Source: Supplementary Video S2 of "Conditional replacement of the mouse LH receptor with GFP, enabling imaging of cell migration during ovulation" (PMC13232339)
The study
The authors made the Lhr-COIN mouse, in which Cre recombinase replaces Lhr with eGFP. They use isolated ovarian follicles carrying one Lhr copy and one eGFP copy to follow LH-receptor-expressing granulosa cells live, with and without luteinizing hormone (LH).

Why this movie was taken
It is the no-LH control (label "after no LH"). A cluster of preovulatory follicles (clusters were 2-4 follicles, each 290-360 µm across) from a 23-26-day-old mouse was cultured for 24 h on a membrane insert with 1 nM FSH, which induces LH receptor expression, then filmed by confocal microscopy at 37°C. Green is eGFP, marking cells that express the Lhr gene; the grey image is probably transmitted light. Whether eGFP replacement was global or only in granulosa cells is not stated for this movie. Single panel, one frame every 15 min, 0 to 15 h on the printed clock. Scale bar 100 µm.

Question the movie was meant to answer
Without added LH, does the distribution of eGFP-expressing cells in the follicles change over 15 h, and does any follicle ovulate?

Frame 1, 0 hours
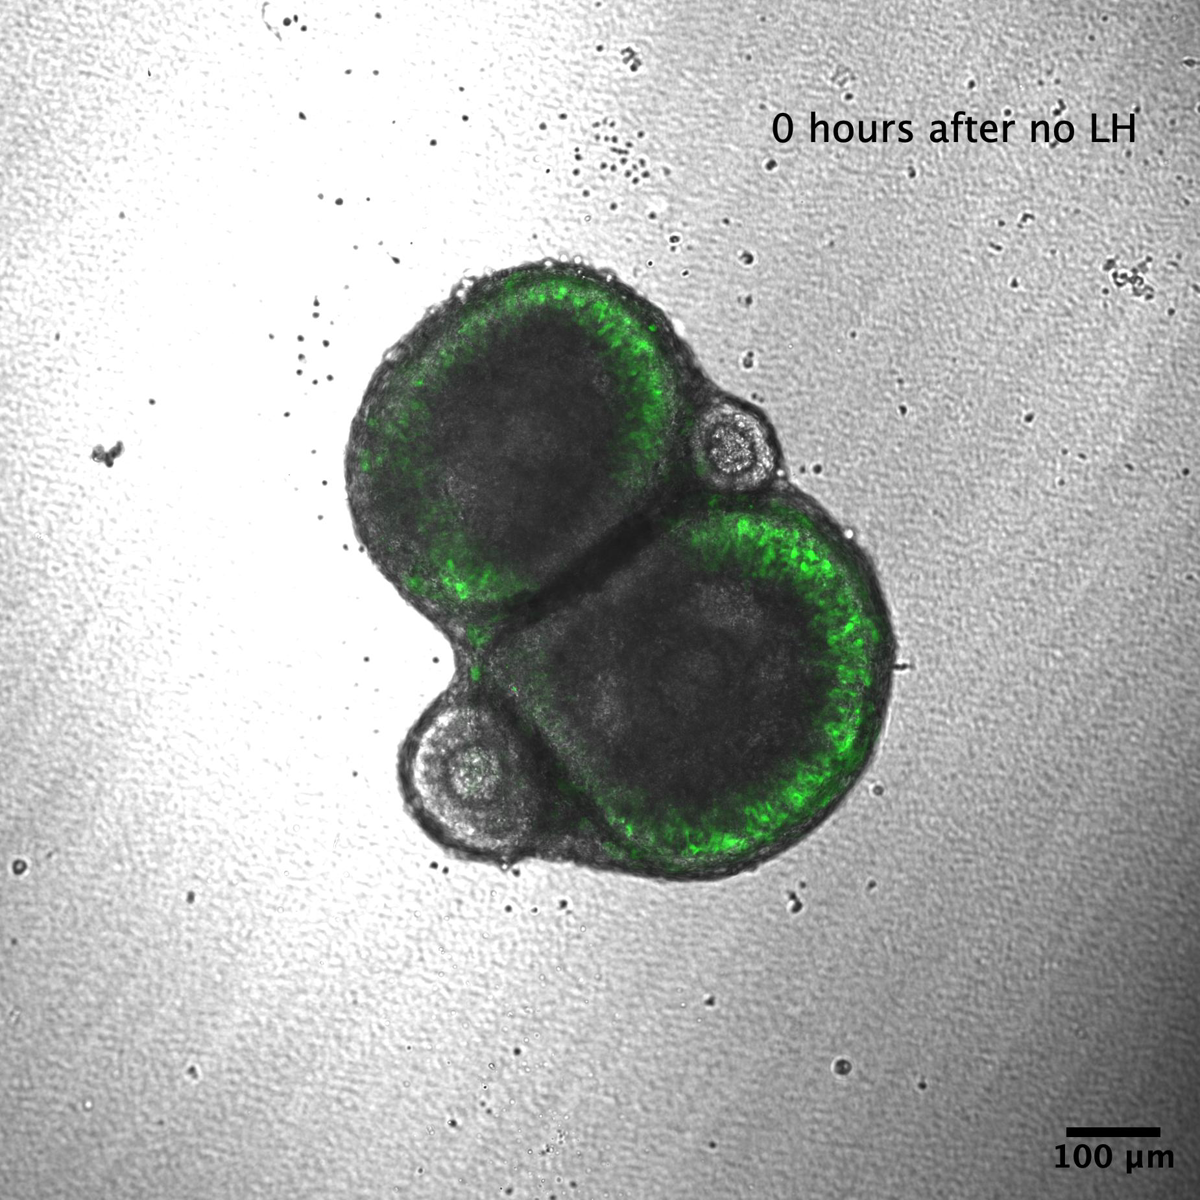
Two preovulatory follicles sit pressed together, with two much smaller follicles attached. In each large follicle, a basal lamina and outer theca enclose mural granulosa cells, which surround the antrum and the cumulus-enclosed oocyte. FSH induces Lhr in the outer mural granulosa cells, while cumulus cells and the oocyte have little or none. From other work, LH raises cAMP in these outer cells and the signal spreads inward through gap junctions and EGF-family ligands, restarting meiosis and leading to ovulation about 12 hours later. LH also makes receptor-expressing cells move inward. This control asks whether that rearrangement, or follicle rupture, happens without LH.

At the start, both large follicles are intact and FSH-primed. Lhr-expressing cells form a peripheral band several cells deep, many of them elongated toward the interior, while the centre lacks clear eGFP; scattering in thick tissue could hide some deep signal. The band is patchy, weaker in the upper follicle and where the two follicles abut, which may reflect uneven expression or optical depth. The small follicles, probably too immature for granulosa Lhr, show almost none; the faint speckle over one oocyte may be autofluorescence. A few eGFP-positive cells between follicles are probably theca or interstitial cells, which also express Lhr.

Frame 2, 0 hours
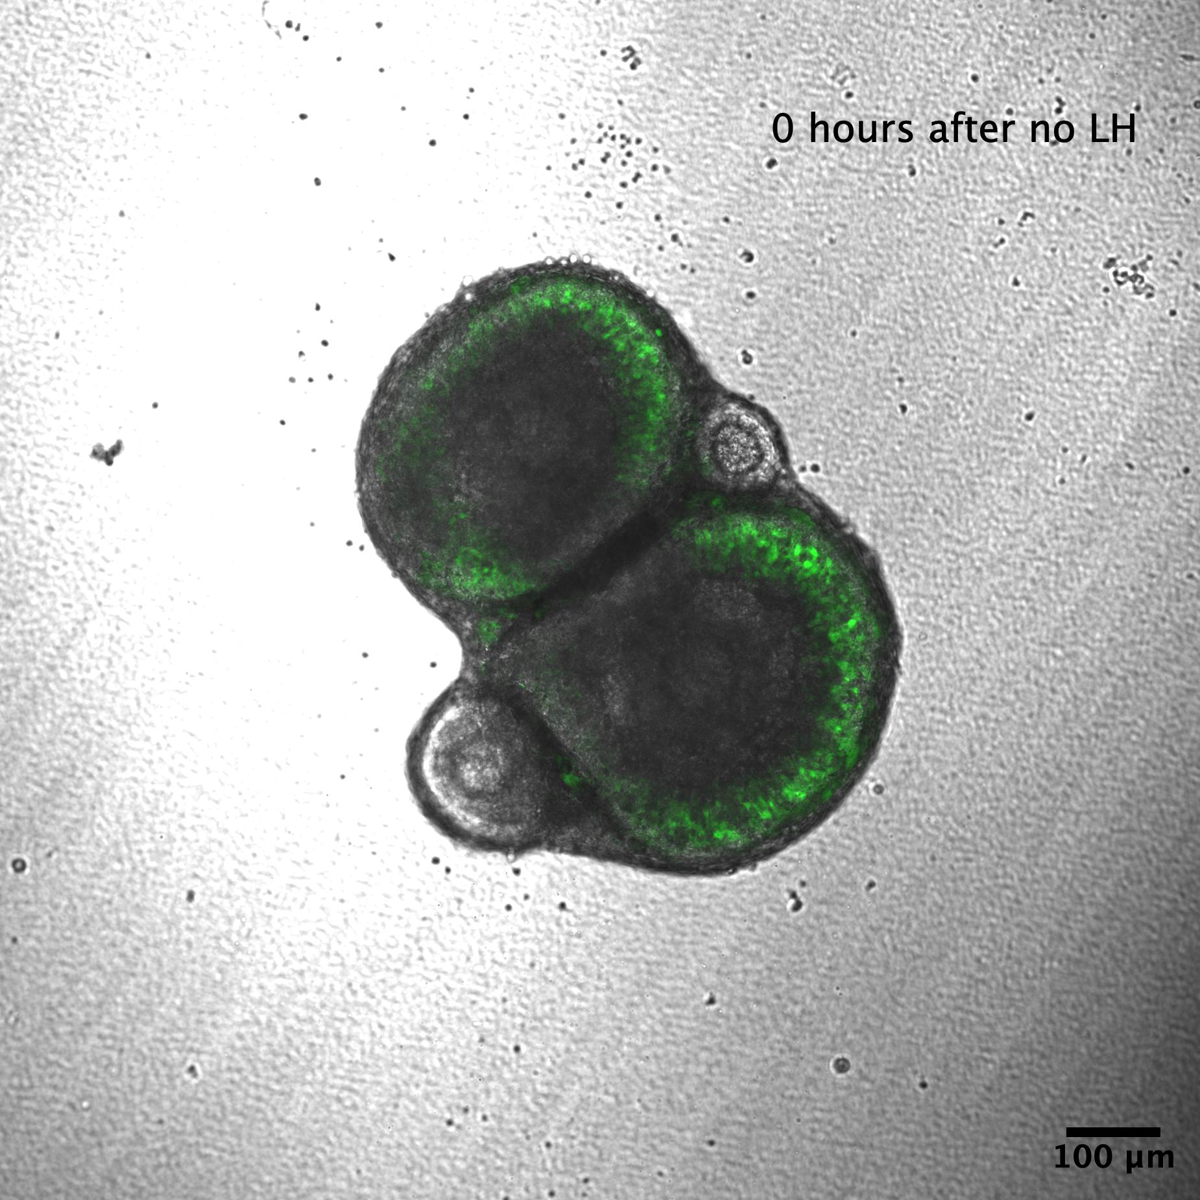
In the first part of the hour, the FSH-primed follicles keep their organisation. Lhr-expressing granulosa cells still occupy the outer mural band of both large follicles, the interiors still lack clear eGFP, and both follicle walls are intact. Without LH, nothing here suggests that these cells have begun moving inward.

The cluster has settled slightly on its membrane. The outer edge of the upper follicle and the larger of the two small follicles have both shifted a little toward the cluster's centre, perhaps through tissue relaxation, slight contraction or tilting. The optical section now cuts different cells, so the softer, dimmer patches in the upper follicle's band do not show loss of Lhr expression. Likewise, an eGFP-positive cell group newly visible between the lower large follicle and its small neighbour is probably theca or interstitial tissue entering the plane. The speckle over the small follicle's oocyte has faded, which fits depth-dependent autofluorescence but does not prove it.

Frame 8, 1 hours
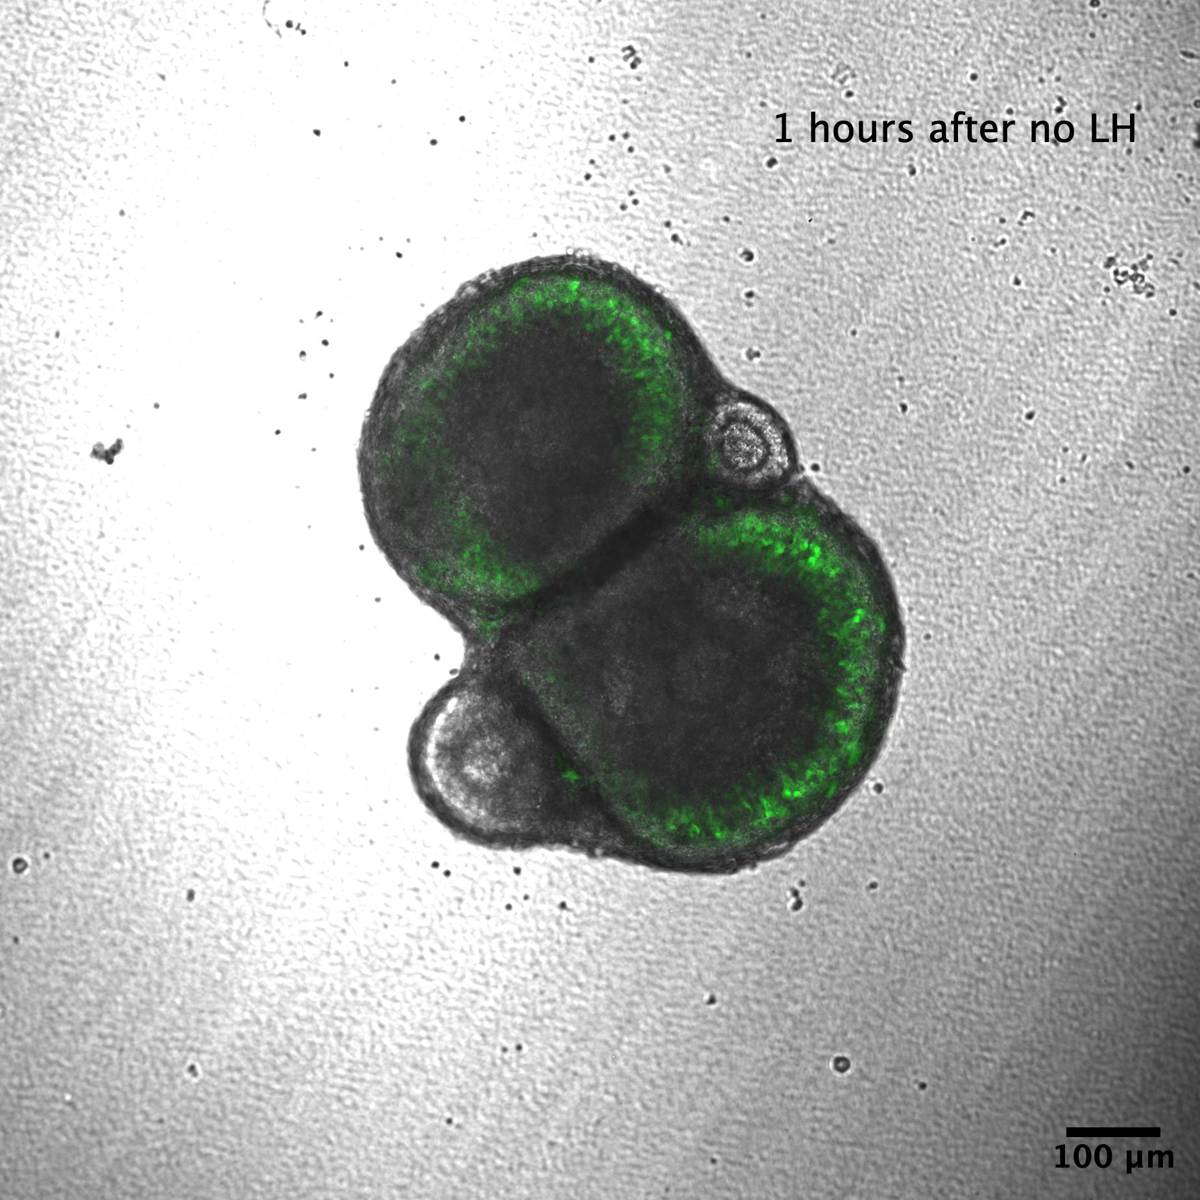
The Lhr-expressing granulosa cells remain in the outer mural wall, and neither large follicle ruptures. In the lower follicle, the inner edge of the eGFP band keeps its distance from the wall, about 70 µm in from the outer surface, and its brightest cells largely hold their arrangement. From other work in mice, mural cells begin extending inward within about 30 minutes of the LH peak, but those first extensions are thin processes. In the LH-treated cluster of the same study the band as a whole has not deepened at this time either, so stability here does not yet separate FSH priming from an LH response.

The eGFP signal weakens slightly in both large follicles, including where they meet. Because the follicle outline and the attached small follicles shift at the same time, slight tissue tilting or settling probably brings different cells into the section, rather than moving cells or changing Lhr expression. The oocyte of the larger small follicle blurs while that follicle's outline stays closed, which also fits a change of depth. The oocytes' meiotic state cannot be read here.

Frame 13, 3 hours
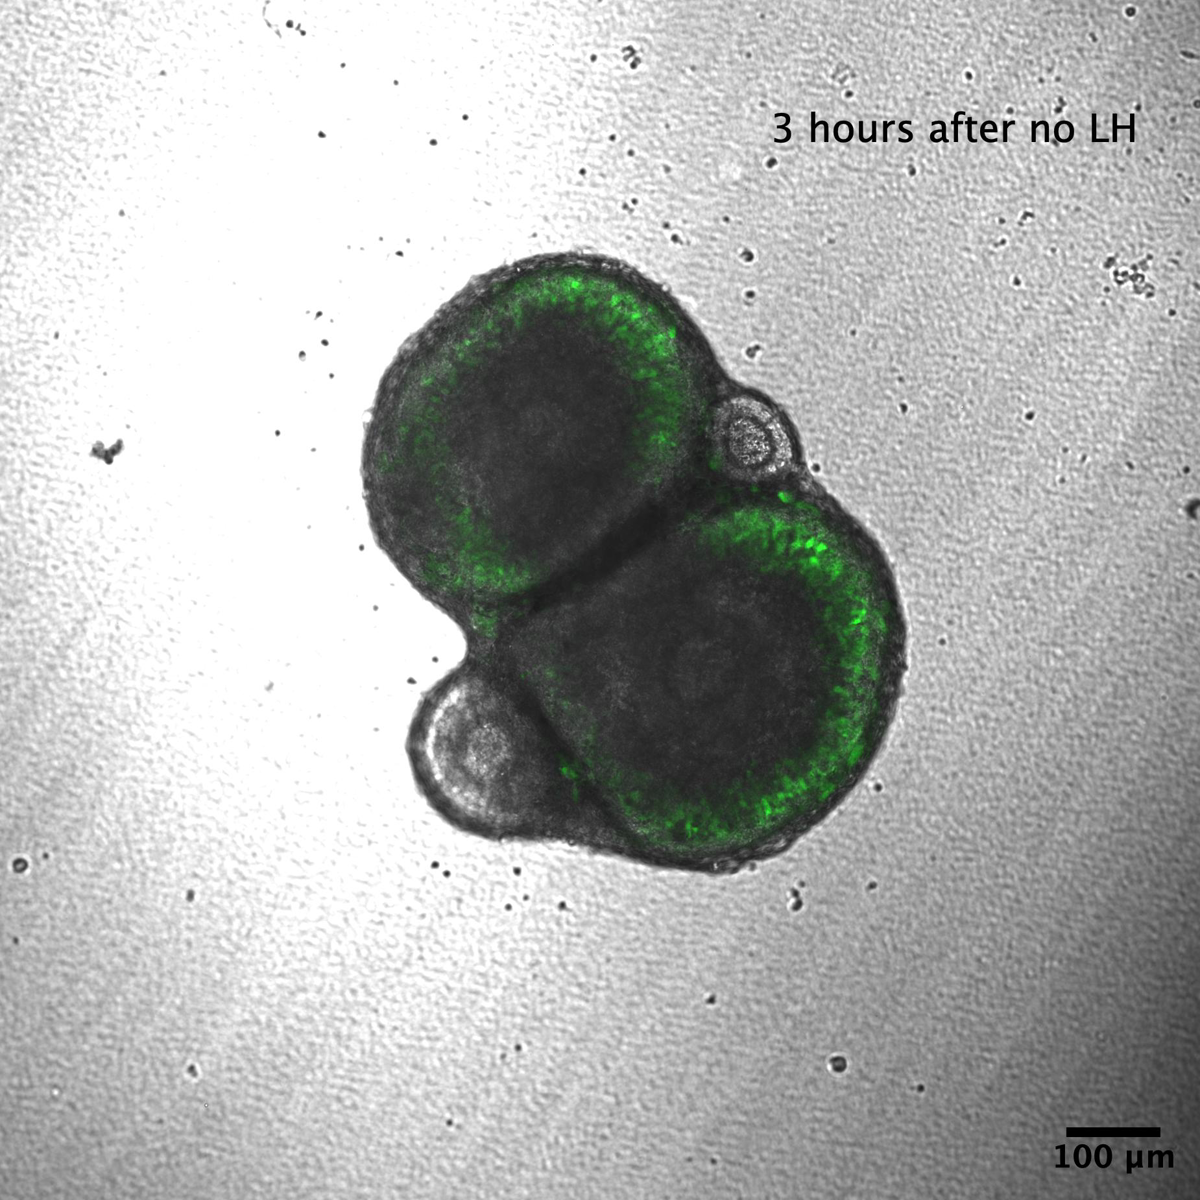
The Lhr-expressing granulosa cells keep their peripheral position at 3 hours, and both large follicles remain closed. In the lower follicle, the eGFP band holds its depth and its brightest cells remain near the wall. From other work, LH progressively increases the share of receptor-expressing cell bodies in the inner mural layer until ovulation. Early in that process the shift is small: the LH-treated cluster of the same study shows no clear deepening of its band by 3 hours. The present stability is therefore what FSH priming alone should give, but it is weak evidence on its own.

A faint rounded structure near the centre of the upper follicle becomes clearer, joining the one already visible in the lower follicle since the start. Each is probably the oocyte within its cumulus; the lower one is about 70 µm across, which fits an oocyte, but nuclear detail and meiotic state remain unreadable. Because the tissue is still shifting slightly, the clearer view probably reflects focus, not oocyte movement.

An eGFP-positive cell or small group brightens beside the smallest follicle, outside the lower follicle's mural band. It is probably theca or interstitial tissue entering the section, though rising Lhr expression cannot be excluded.

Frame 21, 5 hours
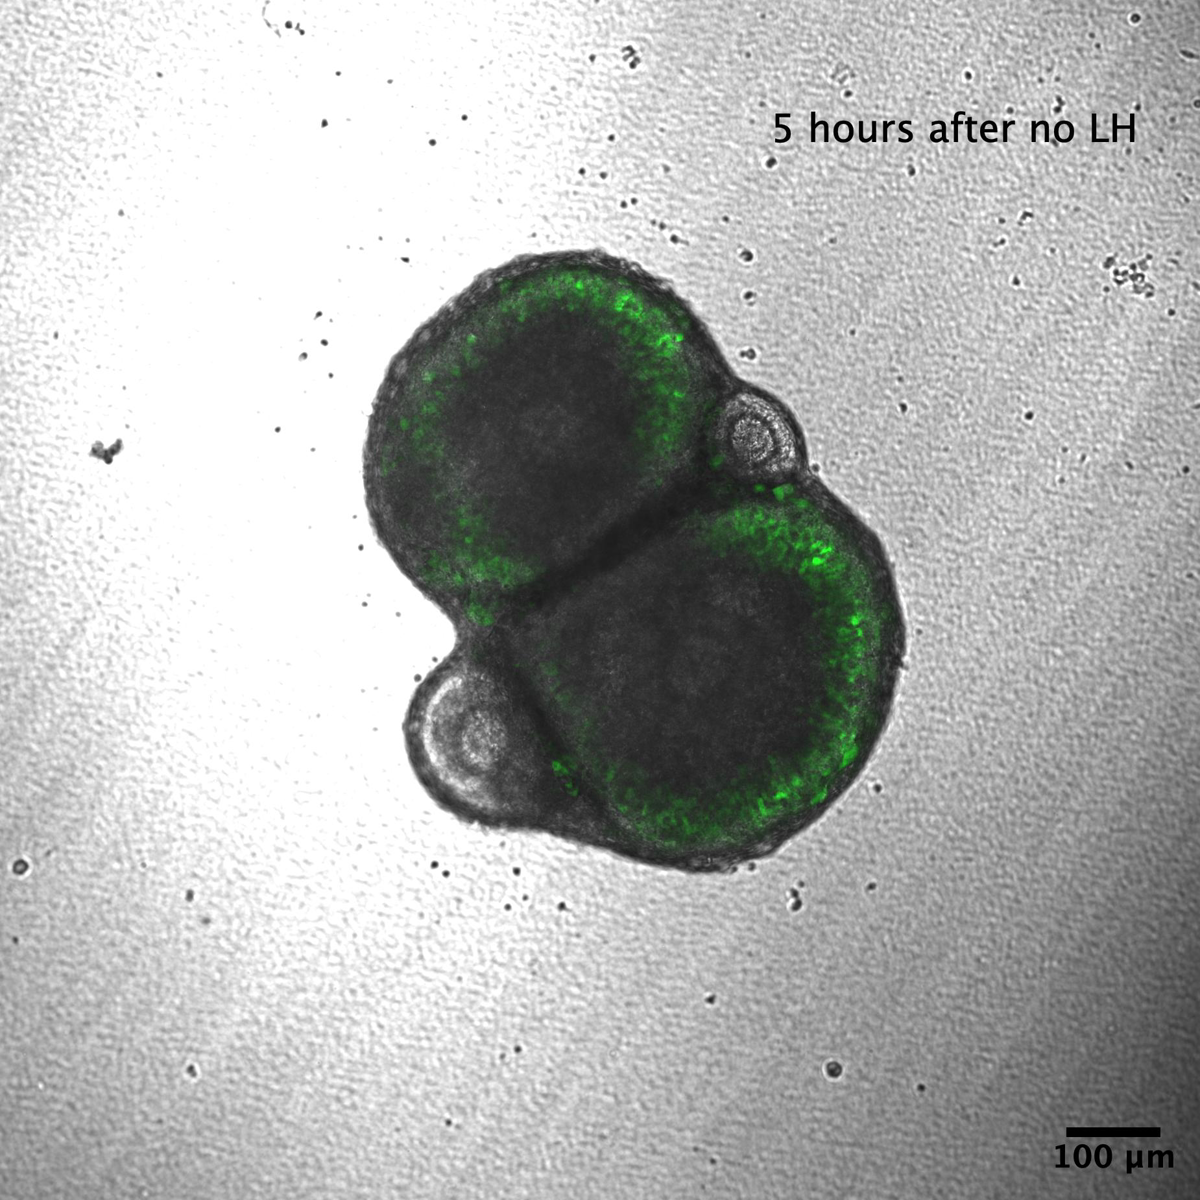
The Lhr-expressing granulosa cells stay in the outer mural wall through 5 hours, and neither large follicle ruptures. In the lower follicle, the bright cell group nearest the smallest follicle keeps its place, and the eGFP-free interior does not visibly shrink. Neighbouring cells probably still hold their places in the FSH-primed epithelium, without the LH signal that would send receptor-expressing cell bodies inward.

Bright granulosa cells change outline in different ways. The most conspicuous ones, in the group nearest the smallest follicle, go from compact spots to shapes stretched along the wall, while some cells farther round the band look rounder and less radially stretched than at 3 hours. They could be changing shape, but a slightly different section through elongated cells would look the same, and none visibly divides.

The eGFP-positive cells outside the mural bands become clearer: beside the smallest follicle, in the cleft between the upper large follicle and the larger small one, and as a flat body along the outer margin of the lower follicle, away from the small follicles. Gradual tissue settling, which also shifts the larger small follicle, favours theca or interstitial cells coming into view over granulosa cells leaving their follicles.

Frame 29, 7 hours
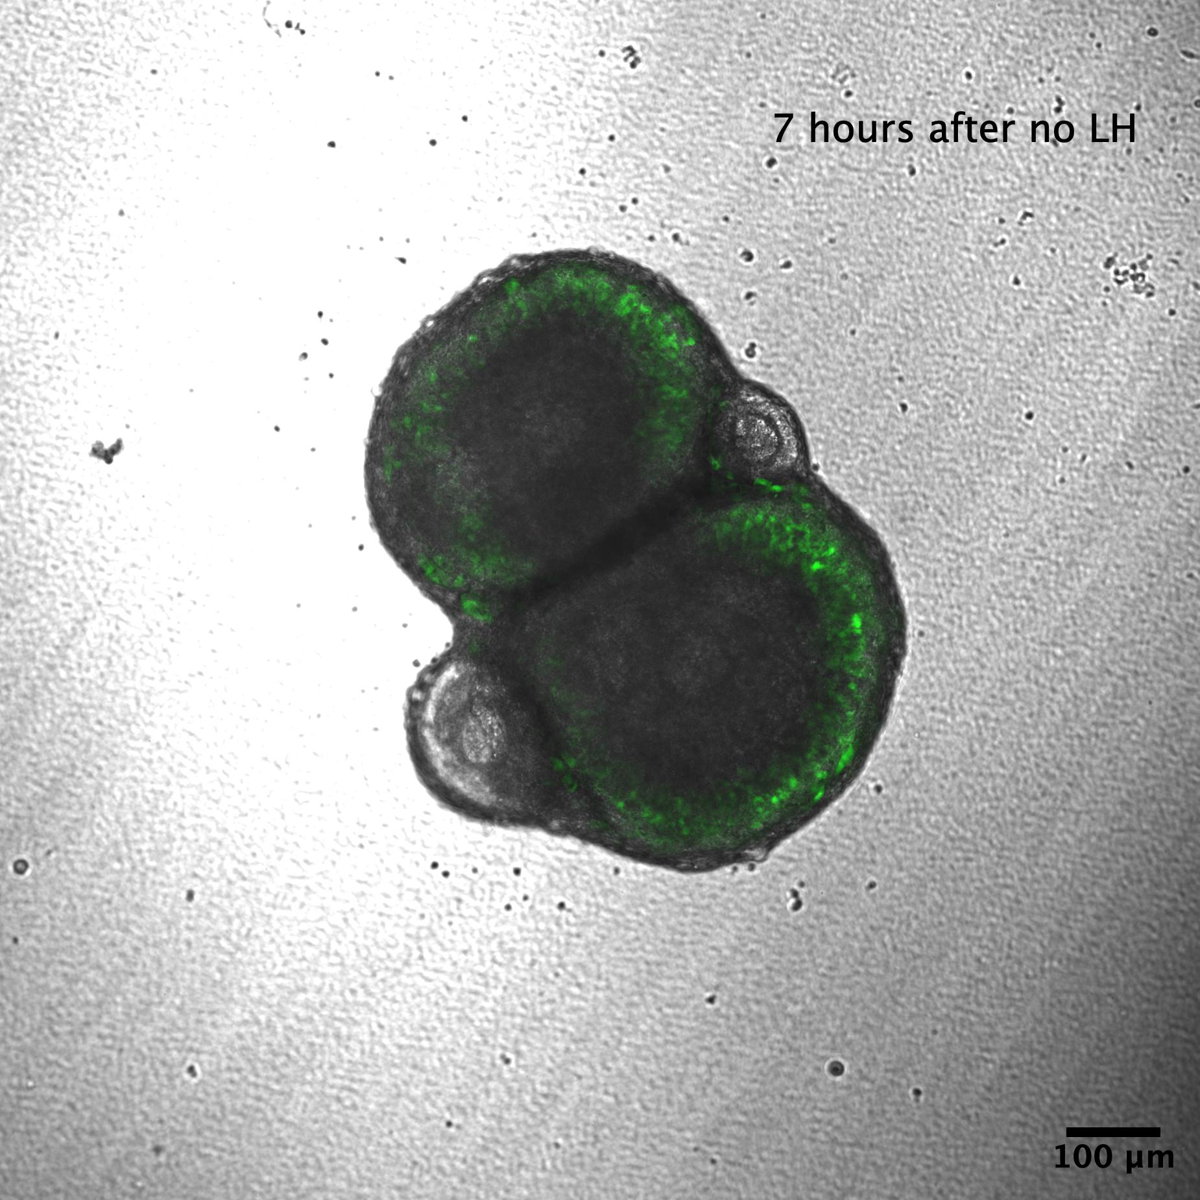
The Lhr-expressing granulosa cells still occupy the outer mural wall at 7 hours, and both large follicles stay closed. In the lower follicle, the band's inner edge has not advanced and several of its brightest cells keep their positions. The band's eGFP has faded slowly and broadly, by about a fifth since 1 hour. A drifting section, bleaching or falling Lhr expression could each contribute; because eGFP is usually long-lived, its presence shows that these cells have expressed Lhr rather than how fast they are making it now.

Cells outside the band do the opposite. Beside the smallest follicle, the compact eGFP-positive group gives way to thin streaks lying along the lower follicle's outer surface, and the flat bodies at that follicle's far outer margin brighten and sharpen, as does the group in the opposite cleft. Flattened, tangential cells outside the mural band strengthen the case for theca, where some cells express LH receptors and which dissection leaves only in part (PMC12704752). Brightening here while the band dims argues against bleaching as the only cause; gradual settling may have brought these cells into view.

Small rounded bumps become more evident on the outer surface of the upper follicle and the larger small one, probably theca or stromal cells rounding or loosening in culture. The wall beneath remains intact, so this is not rupture.

